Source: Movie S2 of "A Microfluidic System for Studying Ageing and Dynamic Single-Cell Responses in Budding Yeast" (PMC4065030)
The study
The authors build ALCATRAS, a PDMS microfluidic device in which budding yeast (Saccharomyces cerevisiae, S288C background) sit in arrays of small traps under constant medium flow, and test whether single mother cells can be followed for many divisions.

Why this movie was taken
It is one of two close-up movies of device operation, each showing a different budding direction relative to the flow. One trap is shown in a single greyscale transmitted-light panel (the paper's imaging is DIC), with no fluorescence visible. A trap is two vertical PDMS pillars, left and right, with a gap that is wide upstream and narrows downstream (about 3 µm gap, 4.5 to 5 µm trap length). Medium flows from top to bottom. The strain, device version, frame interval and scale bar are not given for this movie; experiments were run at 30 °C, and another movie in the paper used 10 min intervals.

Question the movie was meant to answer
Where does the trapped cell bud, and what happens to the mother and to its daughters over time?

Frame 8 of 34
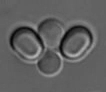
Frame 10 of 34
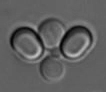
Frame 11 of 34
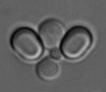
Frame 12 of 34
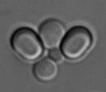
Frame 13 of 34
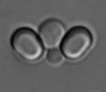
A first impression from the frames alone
Optical switch of the whole daughter at separation suggests that attached buds are held at a different depth from the mother. Seen: attached buds have a dark interior and a bright downstream rim throughout growth. Between frames 8 and 9-10, and between 28 and 29-30, the daughter takes on the mother's shading, with a grey interior and a dark crescent on one side. Mother and pillars do not change similarly, and the new bud is dark again. The second switch starts in one frame, while the third bud is still only a thin band. Inference: the neck may hold the bud out of the mother's focal plane, and the daughter may drop or tilt once the neck loosens. That would make the switch a label-free marker of mechanical separation, preceding loss by about 4-5 frames in both cycles. A change in refractive index or cell shape is less likely at this speed but is not excluded.

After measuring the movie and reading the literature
Yeast buds change focus before being washed away
In all four bud cycles seen in two neighbouring movies, a bud that had looked dark with a bright rim abruptly lost that look (its rim contrast reversed in three and faded in one), as if it had moved through the microscope's focal plane, and the three that could be followed were washed away about three to six frames later.

Two things remain untested. Nothing here measures depth directly, and nothing marks the neck. The cause of the change is therefore inference.

What is seen is firm but small: four events from two mothers. A growing bud is dark inside with a bright rim. In Movie S2 the first daughter's signed rim gradient falls from +24 at frame 7 to -16 at frame 12 and the cell is gone at 13; the second goes from +22 at frame 28 to -8 at 29 and about -18 by 31, and is gone at 34. A second edge fit agrees. In Movie S3 one bud reverses between 32 and 33, and one only fades, from +24 to +10 between 17 and 18. So contrast switches in four of four and reverses in three of four. Three of three that can be followed are lost about three to six frames later; the fourth is cut off.

The best control is accidental. The two movies share a frame clock, since their pillar changes correlate 0.98 at zero lag. At each of the four events the other trap's bud keeps its contrast sign, which excludes a refocus or lamp change. As edge contrast reverses across focus, a depth or attitude change of the daughter is the best reading, about 85%. The fading-only event is weaker evidence, and its mother shifted slightly at the same frame. My earlier evidence for tipping, an elongating outline in S3, did not survive a refit on a narrower arc, so depth and tilt cannot be told apart.

The trigger is open. In both S2 events a trace of the next bud is present at or just before the switch, so pushing fits there. In both S3 events no new bud is visible at the switch, which speaks against pushing as the sole cause, but both of those buds moved sideways, so flow pivoting an attached bud fits too. Neck loosening fits the lead before loss, and I give it about 50%. 'Marker of separation' is not shown.

The source paper states that downstream daughters separate rapidly after cytokinesis and shows a comparable uncommented change in Fig. 2C; Figs. 1, 3 and 4 do not test it. The nearest paper opened, PMC10371227 from the same laboratory, says buds in these traps move more in Z than mothers and so change appearance. What is left as new is only the timing before washout, in three followed events.

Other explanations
1. Field-wide focus or lamp jump: under 2%. The other trap keeps its contrast sign in 4 of 4 events on the same clock.
2. Refractive-index or composition change: about 5%. For: core grey level rises too. Against: reversal at fixed focus in 3 of 4 would need the daughter to become less dense optically than medium. It remains possible as a contributor to the fading-only event.
3. Real shape change of the daughter: about 8%. For: S3 daughter looks elongated. Against: fits do not establish elongation, and S2's fitted outline becomes smaller, which a shift of the fitted edge feature would also give.
The remaining rivals concern the trigger of a depth change.
4. Pushing by the next bud: about 20%. For: coincident in 2 of 2 S2 events. Against: in 2 of 2 S3 events no new bud is visible by eye at the switch (18, 33). The neck-darkness measure was too noisy to time bud onset in S3.
5. Flow pivoting a bud still attached: about 30%. For: S3 first daughter shifts sideways during 14-18 before switching; S3 second bud also jumps sideways, centre 73 to 78 px. Against: none decisive.

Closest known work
PMC10371227 (opened by passage; BABY, same laboratory, same traps) is nearest. Same: 'Buds also move more in the Z-axis relative to mother cells, changing how they appear in bright-field images'; cytokinesis is sometimes visible as a darkening of the bud neck. What is left as new: an abrupt contrast change of the whole bud, timed a few frames before washout. I did not find that in the passages read.
PMC6065389 (opened): axial bright-field signatures identify yeast cells; same optics, no separation event.
PMC8579017 (opened): label-free impedance detection of daughter removal, with bud rotation by flow where channel height allows; related mechanics and goal, non-optical, no contrast switch in the passages read.
PMC8973578 (title and opening only): bud reorientation and daughter dissection.

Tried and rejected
Tilt from S3 elongation: claimed after a check, withdrawn after a check failed to repeat it on a narrower arc. 'S3 second event is in an unusually small bud': withdrawn; its radius (11.5 px) is below its sibling's (14.5) but like S2's first daughter (about 11-12). Timing bud onset from neck darkness: too noisy in S3, so onsets are by eye. First unsigned circle fit: jumped edges and misfitted frame 13, replaced by the signed fit. S4: one trap spans roughly 10 px. Minutes not given because no interval is stated. Searches on contrast or focus signatures (14, 19, 27) and on separation or detachment (13, 22, 26) found no report of this switch.

